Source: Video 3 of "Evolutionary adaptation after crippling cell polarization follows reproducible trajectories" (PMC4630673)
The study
The authors delete BEM1, a gene for a regulator of the small GTPase Cdc42 that acts in cell polarization, from haploid budding yeast (Saccharomyces cerevisiae, W303 background). They then passage bem1∆ populations for many generations by serial dilution in rich medium and study the cells along the way. Yeast must polarize to a site before it can form a bud, so budding is used as a proxy for polarization.

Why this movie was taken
It documents the cells at the start of the evolution experiment. A microcolony grows from an individual bem1∆ cell, taken from the same single colony that founded the main set of evolving lines (A lines). Cells are confined in an agar pad for constant culturing conditions. Single panel, transmitted-light DIC microscopy, 60× oil objective, no fluorescent marker. One frame every 2 min; printed clock (hh:mm) runs from 00:00 to 12:00. No scale bar is shown.

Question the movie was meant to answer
How do cells of the founding bem1∆ colony grow, bud and divide, and what are their sizes, shapes and fates over time?

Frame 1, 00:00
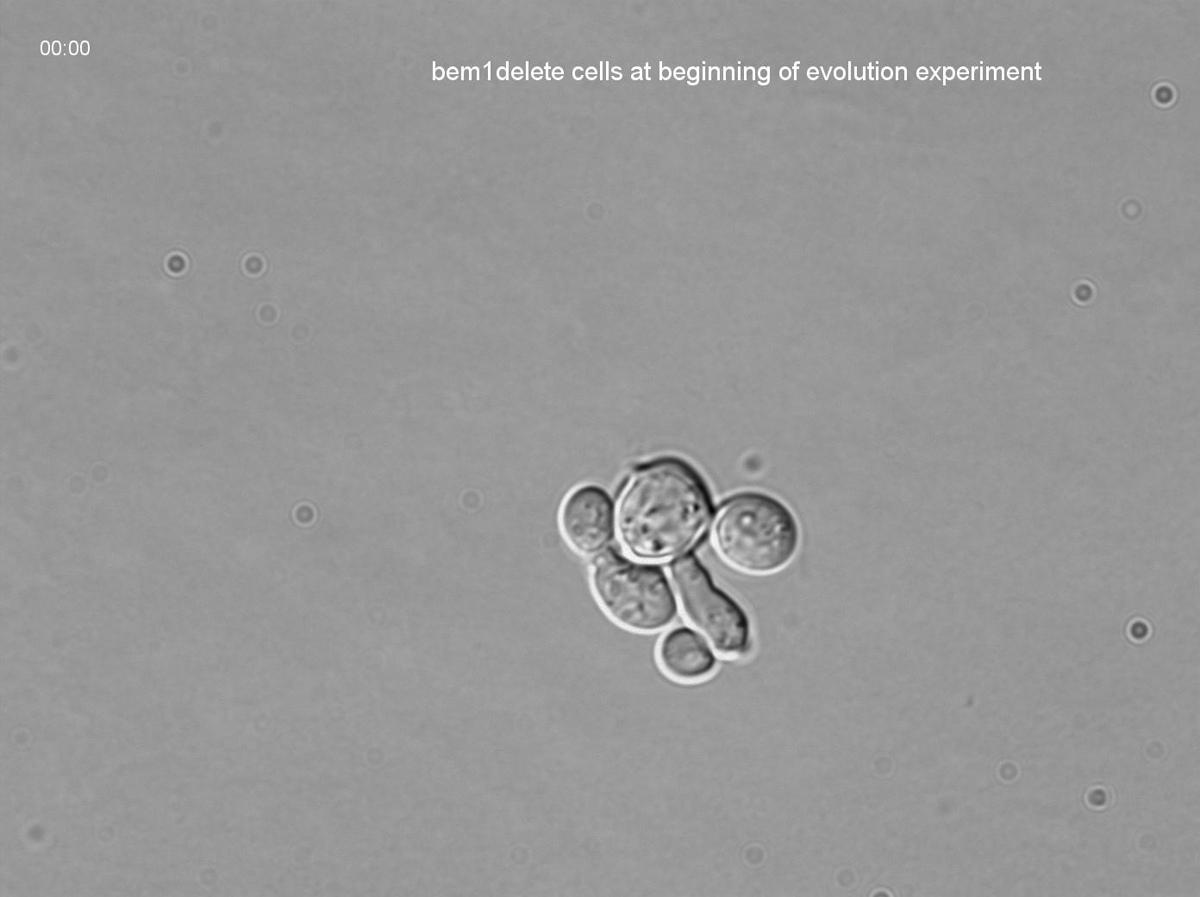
A budding yeast cell reproduces by choosing one spot on its cortex, concentrating active Cdc42 there, and directing actin-guided secretion and wall synthesis to it so that a bud grows. Bem1 is the scaffold that, in wild-type cells, holds Cdc42's activator Cdc24 near active Cdc42 and an effector kinase, a positive feedback that helps a single site win. Without it, cells can keep adding mass and wall in all directions while failing to polarize, so a delayed bud should show up as an oversized, round mother. The movie asks how often founder bem1∆ cells still manage to bud, and what becomes of those that do not.

The lineage has already budded several times, since about six cell bodies sit together, although DIC cannot show which pairs still share cytoplasm. Their sizes and shapes vary widely: the largest is a swollen, nearly round cell with a coarse, granular interior, probably vacuoles and other organelles and possibly a sign of stress. Beside it lie a fairly large round cell, an oval one, two small ones that may be buds or recent daughters, and an elongated, waisted cell. That spread fits polarity that is unreliable rather than absent, with growth poorly confined in space, but one frame cannot show which cells are still growing.

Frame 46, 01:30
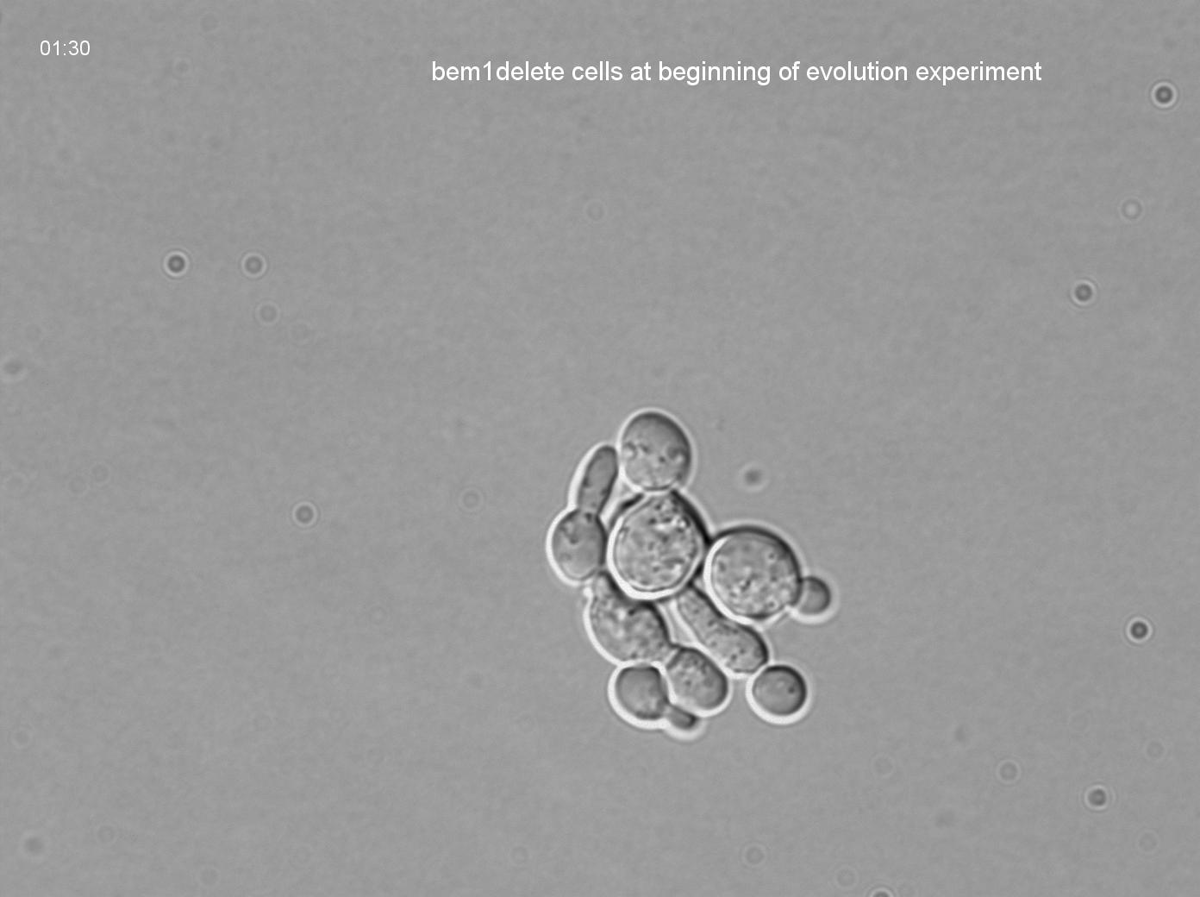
All six cells polarize and bud within 90 minutes, one bud each, so these bem1∆ cells can still select a single Cdc42 site. Probably the bud-site landmark Rsr1, which recruits Cdc24 without Bem1, helps them do so; the movie cannot show this.

The swollen cell and the waisted cell lead, each with a small bud by 00:16. The swollen mother's bud enlarges fast until about 00:44 and then slows, so its granular interior did not mean arrest. The left-hand small cell follows by 00:44, the oval cell by 01:00 and the lower small cell by 01:16. The two small bodies are therefore daughters able to bud, not attached buds. The big round cell widens slightly before budding last, after 01:16, as expected if mass accumulates while polarity is delayed.

Size at budding thus varies greatly. One bud is narrow, perhaps from prolonged tip growth or squeezing by neighbours.

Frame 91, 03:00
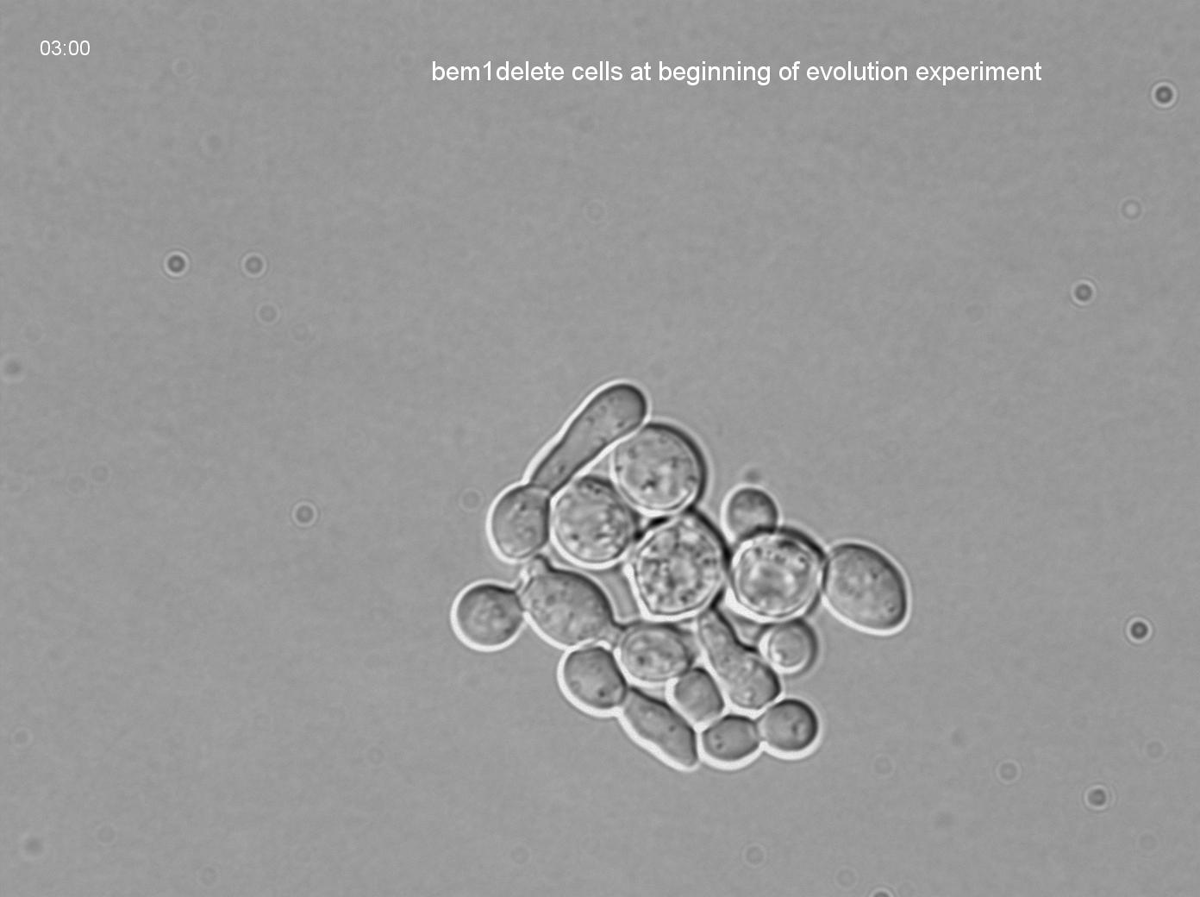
The colony keeps polarizing: it gains six buds on its twelve bodies. The swollen mother starts another by 02:16 and the big round cell by 02:44, so neither large size nor granular interior ends cycling. The oval and waisted cells also rebud, by 02:00 and 02:16. Because yeast normally makes one bud per cycle, these mothers have probably divided. Two recent daughters make first buds by 02:00 and 02:30.

Bud timing remains uneven. The swollen mother's first daughter still has no bud and has become larger and rounder, consistent with growth all over its surface while polarity is delayed. The swollen, big round and oval cells rebud well away from their first sites, but W303's bud4 defect could explain this without Bem1 loss.

The narrow bud lengthens into a club, slowing after about 02:30. Another becomes elongated with one side free, favouring prolonged tip growth over squeezing alone.

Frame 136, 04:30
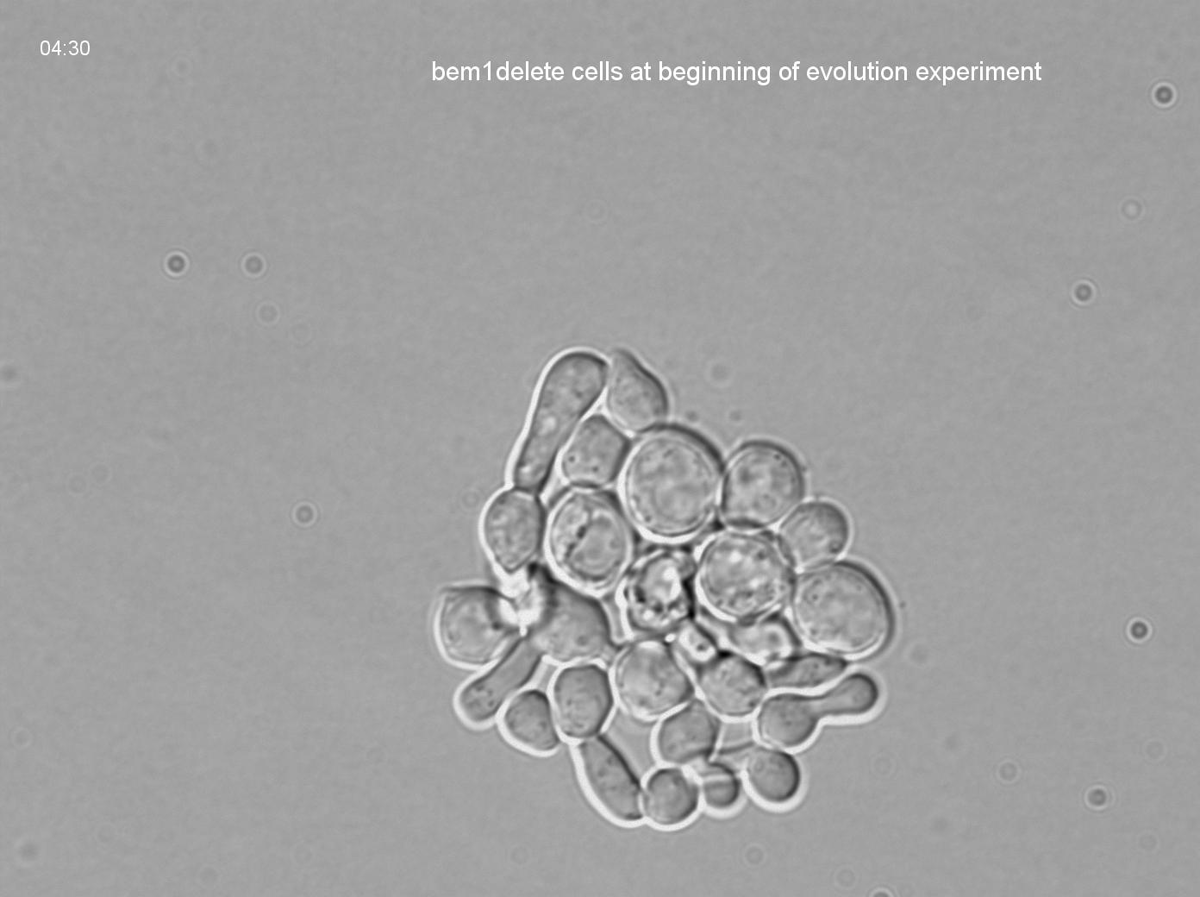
The first cell failure appears. The swollen, granular mother at the colony's centre is still full at 04:20, but two minutes later it is a shrunken, irregular, high-contrast body. In the same step its neighbours shift into the freed space, and faint specks appear in the medium beside the colony. Sudden volume loss with what looks like expelled material points to membrane or wall rupture and loss of turgor, so it probably died, although no viability marker confirms this. Its earlier buds showed that it could cycle, not that it would survive. As the cells shift, a bud hidden beside the granular big round cell comes into view by 04:26, so hidden buds must be expected.

Most of the colony still polarizes. The large round cell above the collapsed mother keeps enlarging; whether the bud that appears at its edge by 03:22 is its own or the adjoining club's is unclear. A long, narrow bud extends beside the waisted cell from about 03:40. A small cell at the opposite edge sharpens to a point, then extends a slender, knob-ended projection into open space, strengthening the case for prolonged tip growth over squeezing. Thus spreading and overly focused growth coexist, probably because polarity is set up and released unevenly.

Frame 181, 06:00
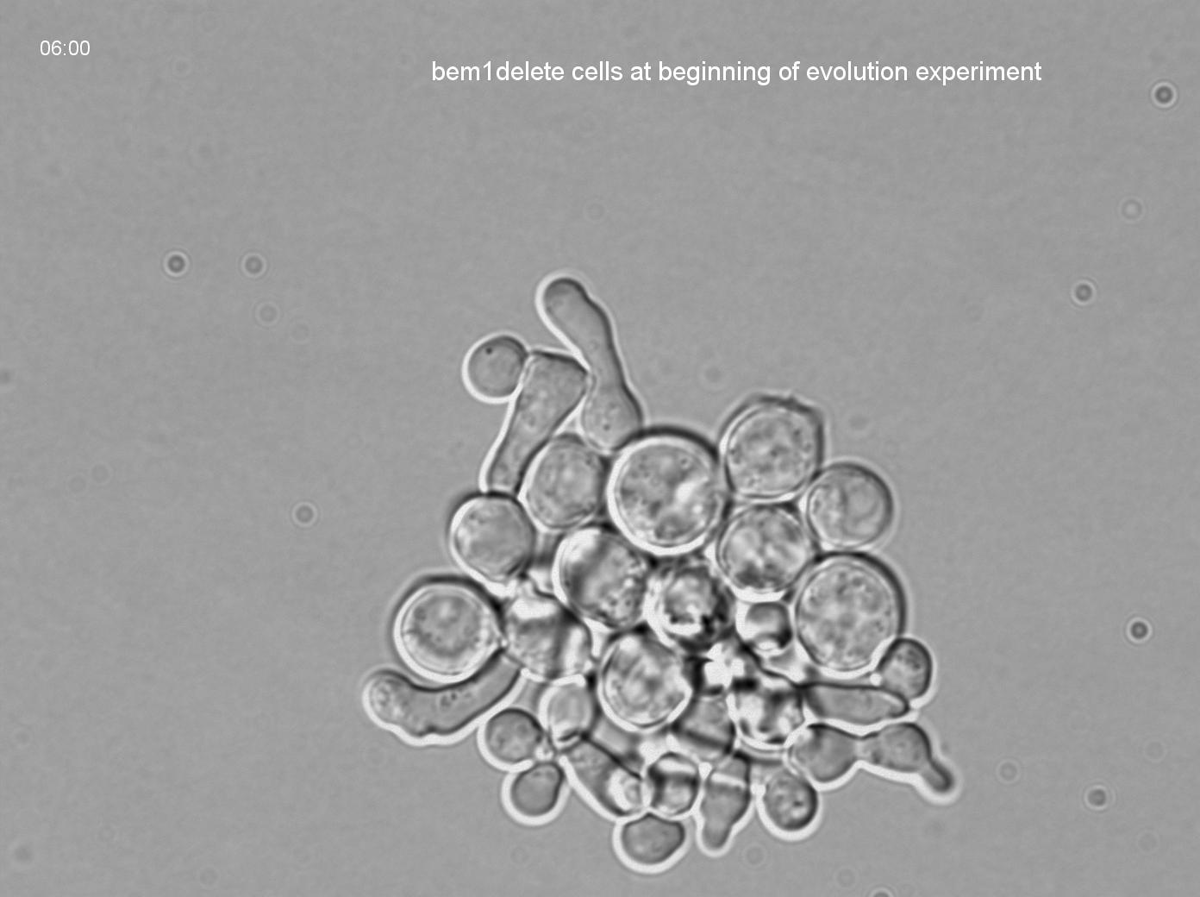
The colony is dividing into cells that focus growth and cells that enlarge without a visible bud. The large round cell above the collapsed mother, its outer neighbours and several other round cells all widen over 90 minutes, consistent with delayed polarity spreading wall growth around the cortex. Buds hidden above or below them cannot be excluded as the crowded centre overlaps. One outer neighbour becomes angular by 05:44, possibly from uneven wall expansion.

At the margin, polarity still succeeds. The club buds near its free end by 05:00, a narrow cell does so at about the same time, and a small lower cell's new bud fills out by 05:16. The knob also sprouts a point after 05:30, either a new bud or renewed tip growth. Such distal sites fit guidance by pole landmarks through Rsr1, as bud4-defective haploids often bud there, but the movie cannot test this. The cell beside the club, born as a round bud at 03:22 and already pointed by 04:30, extends its point into a long tube, probably through a delayed switch from tip to all-round bud growth.

The collapsed mother shows no recovery, supporting death.

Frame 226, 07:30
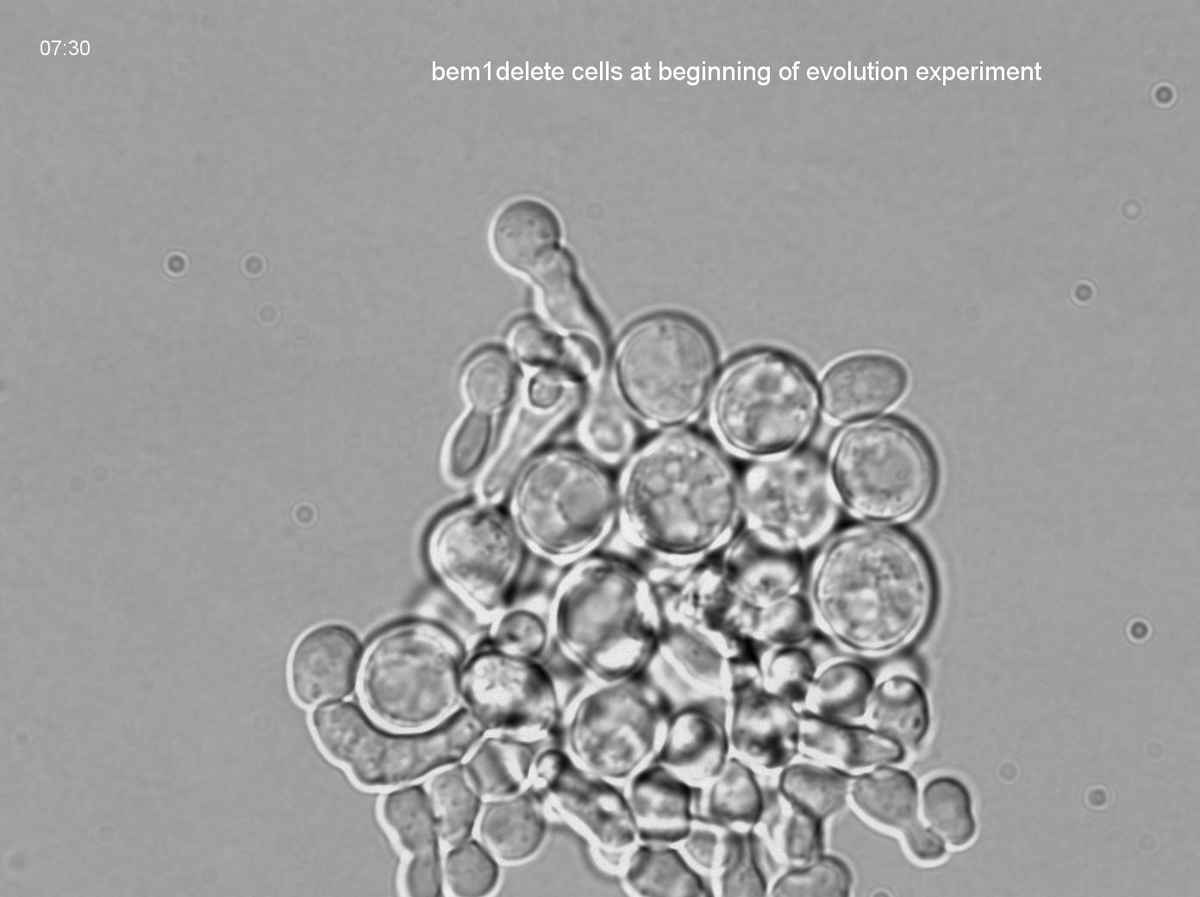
Some of the enlarged cells now recover polarity, so swelling in these cells can mean a delay rather than permanent failure. A bud appears at the outer edge of the large round cell above the collapsed mother at about 06:18 and by 07:30 nearly matches it in size, while the cell itself barely widens. If it is the mother, as seems likely, its growth has been redirected into the bud. Another bud emerges by 06:44 between the formerly angular cell and its outer neighbour. The largest round cell at the outer flank still widens without a visible bud.

Polarity continues at distal poles. The curved elongated cell buds at its free end by 06:30, and the tube's tip narrows, then rounds into a bud by 07:06. The club's daughter makes its own elongated bud from 06:30. The knob's point rounds into a terminal swelling by 06:26, favouring a new bud over simple tip extension.

A high-contrast central body, probably the collapsed mother, crumples further, supporting death. The lower margin now grows out of view, so fates there are incomplete.

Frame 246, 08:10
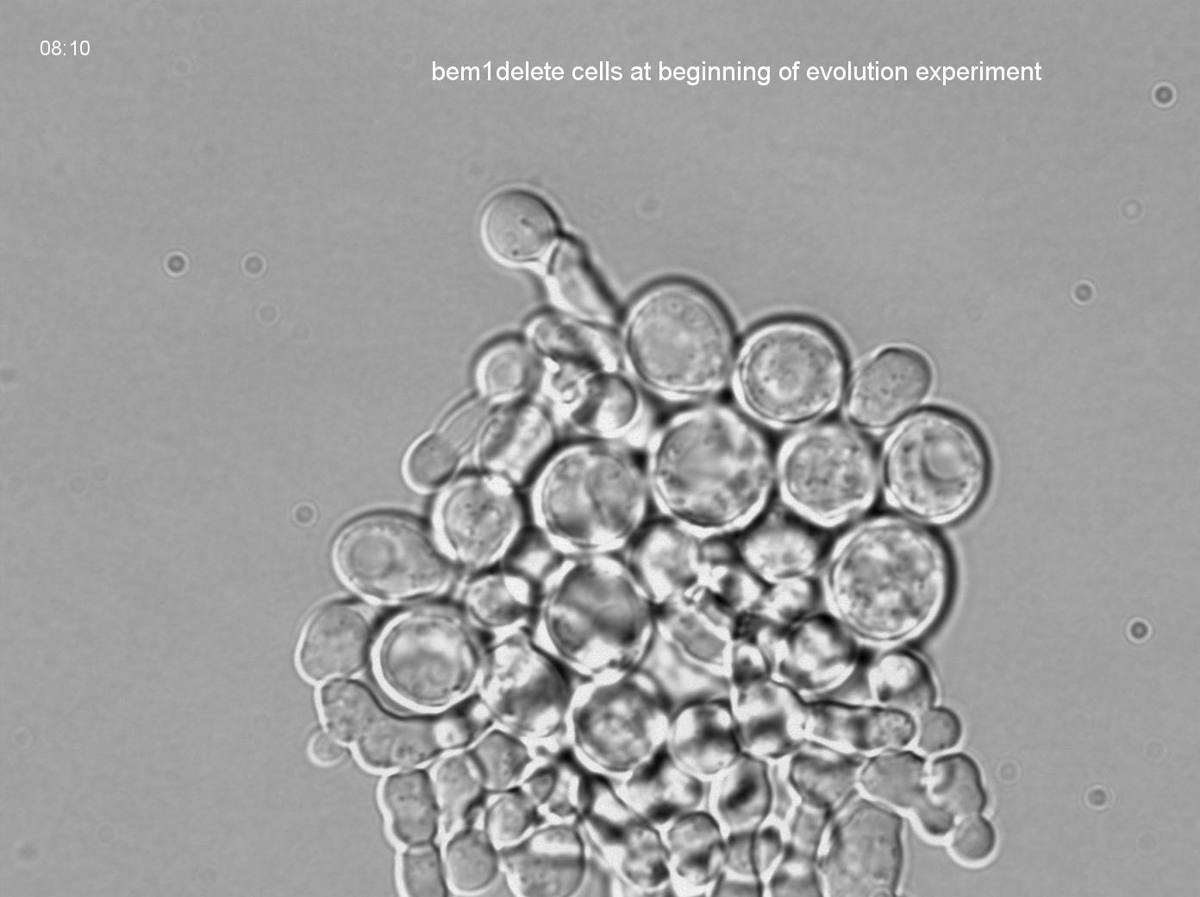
Several delayed cells now polarize, and one does so while its neighbours confine it. The pear-shaped cell on the left flank shows a small bud at its crowded upper side by 07:36. The bud fills the gap and looks box-like by 08:10, probably moulded by its neighbours, while the mother becomes rounder. The curved elongated cell starts a small side bud by 08:04, so it is not limited to its free end. At the opposite edge, small new buds extend chains of narrow cells.

A large oval cell sharpens into view below the pear-shaped cell by 07:50, after showing only as a blur. It had grown out of the focal plane, so some "unbudded" round cells may likewise carry hidden buds.

Most of the big round cells widen only a little, and the largest on the right flank still has no visible bud. The tube's terminal bud rounds and enlarges, consistent with growth spreading over its surface. The collapsed central body shows no recovery.

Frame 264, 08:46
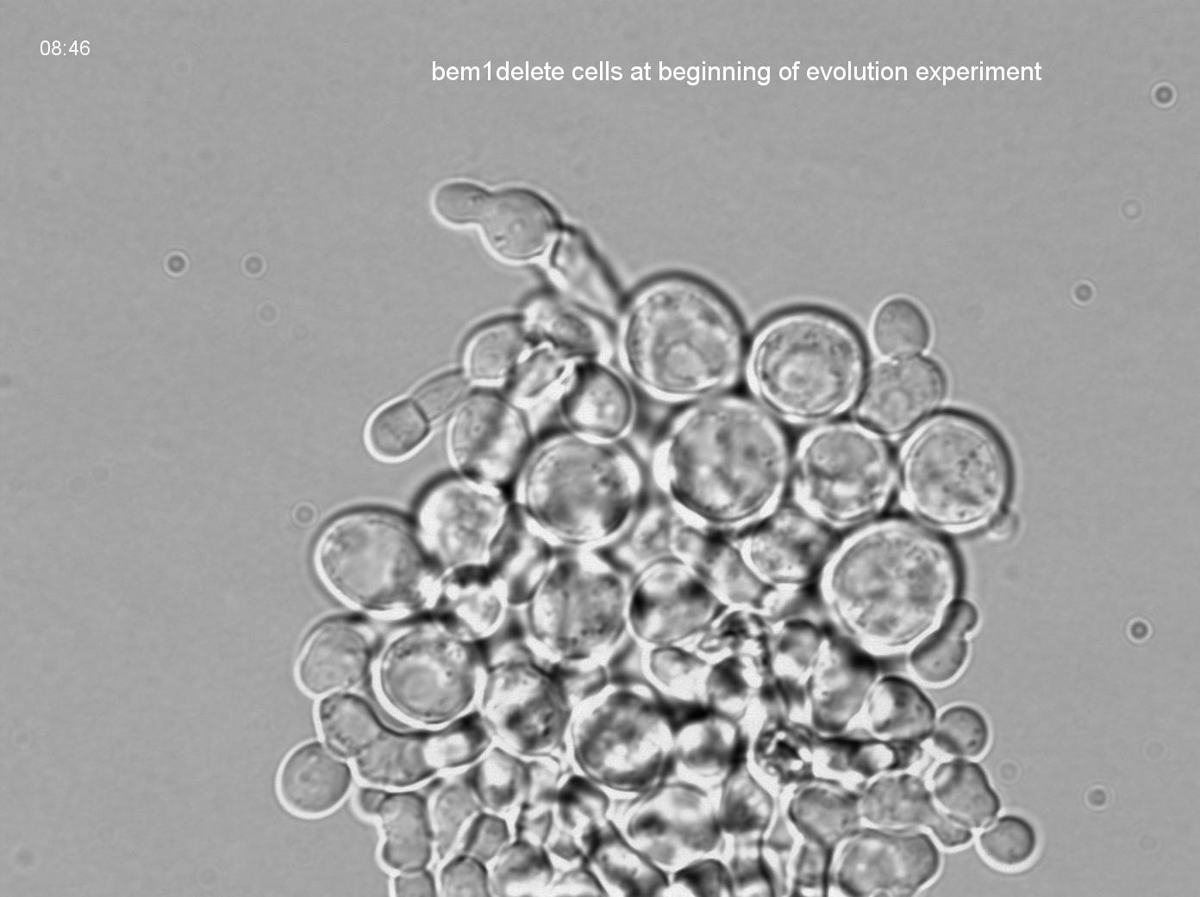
A second cell fails in the colony interior while polarized growth continues at the margin. A small, full, round cell attached to or abutting a narrow one, below the collapsed mother, becomes a crumpled, high-contrast body between 08:18 and 08:20 and does not recover, suggesting sudden rupture and death. It was far smaller than the big round cells, so extreme swelling is not required for collapse; fragile wall at a misplaced or unfinished growth site is one possible cause.

The tube's rounded terminal cell sharpens by 08:16, then extends an elongated bud from its distal end, so it repolarizes soon after all-round growth. The oval cell that emerged by 06:44 beside the formerly angular cell also buds by 08:16. The curved cell's side bud enlarges strongly, showing efficient delivery of membrane and wall once a site is chosen.

The left-flank oval cell rounds up and several giants widen slightly, consistent with continuing polarity delays. A small body emerging beneath the largest right-flank giant by 08:20 grows and gains a knob by about 08:40, but its mother is uncertain.

